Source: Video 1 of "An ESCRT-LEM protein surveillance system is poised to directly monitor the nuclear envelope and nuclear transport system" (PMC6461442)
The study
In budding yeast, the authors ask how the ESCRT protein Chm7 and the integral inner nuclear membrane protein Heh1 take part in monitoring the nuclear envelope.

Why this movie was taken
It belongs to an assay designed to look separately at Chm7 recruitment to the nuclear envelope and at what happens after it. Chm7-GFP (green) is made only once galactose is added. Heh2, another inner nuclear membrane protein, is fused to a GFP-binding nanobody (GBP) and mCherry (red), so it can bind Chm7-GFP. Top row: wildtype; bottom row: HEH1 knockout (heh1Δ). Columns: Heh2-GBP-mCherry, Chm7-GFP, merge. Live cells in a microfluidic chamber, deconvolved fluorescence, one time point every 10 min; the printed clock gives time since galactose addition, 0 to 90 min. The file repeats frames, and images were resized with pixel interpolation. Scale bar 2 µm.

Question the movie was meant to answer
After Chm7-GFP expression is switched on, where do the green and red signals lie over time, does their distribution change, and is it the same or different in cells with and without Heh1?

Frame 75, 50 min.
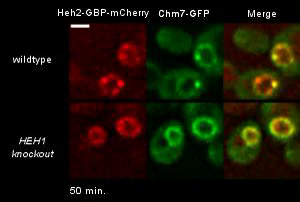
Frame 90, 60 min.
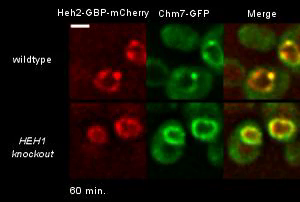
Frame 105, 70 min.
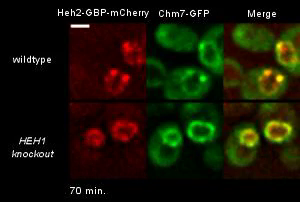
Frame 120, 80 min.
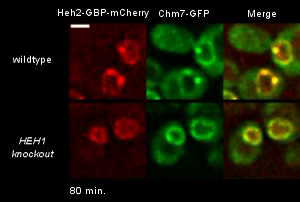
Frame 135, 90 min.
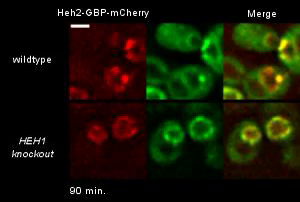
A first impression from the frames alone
Focus tightness may follow the Chm7 load on the rim as well as the genotype. Seen: the wildtype lower nucleus has the least Chm7-GFP on its rim and the tightest, most lasting focus. The upper nucleus has a fuller rim with less dominant foci. The cropped third wildtype nucleus is bright, with only broad patches. The heh1Δ nuclei are the most loaded at 50-70 min and are nearly all rim. Inference: the nuclei may form a series in which a limited assembly site, or limited Heh1, gathers Chm7 at low load, while excess Chm7 fills the remaining nanobodies and hides or competes with foci. Expression level is therefore a confound for the genotype reading. Against it, heh1Δ Chm7 falls by 90 min without foci forming, and the third wildtype nucleus is cropped.

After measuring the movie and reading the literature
Chm7 load does not explain missing foci
In four yeast nuclei compared at similar amounts of the repair protein Chm7 on the envelope, the two with Heh1 kept a bright spot and the two without it had a smoother rim, so the amount of Chm7 alone does not explain the difference, although in the two nuclei with Heh1 the green spot stood out less as the rim filled.

The first reader proposed a series: little Chm7 on the rim gives a tight focus, much Chm7 gives a full rim without foci, so expression could confound the effect of losing Heh1. The movie has only two scoreable nuclei per genotype, and the paper's other movies are tomograms.

Part of the proposal holds. From 50 to 90 min the fuller of the two wildtype nuclei has the weaker green focus at five of five time points, and within each wildtype nucleus focus contrast falls as the rim fills. Red clustering is also lower in the fuller wildtype nucleus at four of five times, but within each nucleus it rises with load and time. Green focus maxima already sit at 224-255 of 255, so a rising rim must shrink the contrast. A true limit on focus size would look the same.

The larger claim does not hold. When wildtype and heh1Δ time points are matched within 10% for rim Chm7, the wildtype green peak stands out more in 31 of 31 pairs; red CV agrees in 26 of 31. Green before induction is 1.62 times higher in the heh1Δ row, so the rows may be scaled differently. Rescaling either way leaves the split (27 of 28; 8 of 9), but dividing it out makes the two wildtype nuclei the most loaded at four of five times. The series order is thus unsafe. Even unscaled, the upper wildtype nucleus ends as the most loaded and keeps a red and green patch. A simulated focus on a full heh1Δ rim is damped but mostly visible.

Against a clean split, one heh1Δ nucleus shows a patch at 40 min as strong as an upper-wildtype focus, gone by 50 min, and a few heh1Δ nuclei with empty vector in Figure 5D have high CV.

The source paper plots clustering over time for 25 cells per genotype, shows a dim heh1Δ example with smooth rims, and restores foci with HEH1. I found no plot of clustering against Chm7 load. A human CHMP7 study quantified only dim cells in one assay to limit overexpression effects, so the concern is known.

Seen: the genotype split at matched display intensity, and falling green contrast in two wildtype nuclei. Untested: why contrast falls, whether Heh1 is limiting, and whether a full heh1Δ rim results from failed clustering. Raw stacks of many cells, with whole-nucleus focus and rim signal, would settle it.

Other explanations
1. Finite assembly capacity within WT: foci stop growing while the rim fills. For: contrast falls with load in 2 of 2 WT nuclei; integrated green focus signal is flat from 50 to 90 min (lower 3242 to 3556, upper 2393 to 2260) as the upper rim median rises 102 to 154. Against: near-ceiling display, single plane; integrated red focus signal is higher at 90 than 50 min (2037 to 3160; 1207 to 2503). About 20%.
2. Excess Chm7 hides or abolishes foci, so expression confounds the genotype result. For: heh1Δ rims are brighter at 50-70 min; simulated bumps are damped; load and max/med rank inversely across the four nuclei at 50-70 min (rho -0.8 to -1.0). Against: this fades at 80 and 90 min (-0.4, -0.2); matched pairs; HEH1 rescue and dim heh1Δ rims in Figure 5. About 5%.
3. Limited Heh1 sets how much Chm7 is gathered. For: authors link lower nur1Δ clustering to less Heh1. Against: nothing measured here; untested. About 20%, overlapping rival 1.
4. Cropping, focal plane or adjoining cytoplasm makes the upper WT rim look full. For: it reaches the panel edge; adjoining cytosol rises 47 to 102 by 80 min. Against: the rim is visibly complete in several frames. About 50% as a contributor.

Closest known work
PMC6461442 (opened; source) is nearest: same cells, same genotype difference by mCherry CV, no load axis; nur1Δ data link less Heh1 with less clustering.
PMC8324300 (opened): human CHMP7/LEM2; in one assay only dim transfected cells were quantified to minimise overexpression effects. Same general concern; different system, no load against focus curve in the passages read.
PMC7139201 (abstract only): fission yeast ESCRT-III/Vps4 releases Lem2-Nur1 from heterochromatin; different question.
PMC7529410 (abstract only): Heh1 facilitates ESCRT-III recruitment in meiosis; no dose test in the abstract.
PMC5069351 (abstract only): CHMP7 membrane binding; no dose test in the abstract.
LEFT AS NEW: only the fall of green focus contrast with rim load in 2 WT nuclei, which display limits can produce.

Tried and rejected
Circle fits with a 79 px shift sat badly on WT upper; replaced by closed-path tracing and 77 px. My first verdict, that load has no effect within WT, rested on green CV from 40 min (rho +0.14, and -0.66 with p=0.16); max/med from 50 min shows a clear inverse ranking, so the verdict was changed to partly supported. Pooled WT green CV against load (rho -0.29, p=0.37) not used: repeated points of two nuclei. Rim median as load is biased because a focus empties the rim; rim mean was used for matching. Third WT nucleus dropped (arc only). Green CV alone not used, since bumps on bright rims barely raise it. Searches found no plot of Chm7 focus against load; they cover titles and abstracts only.

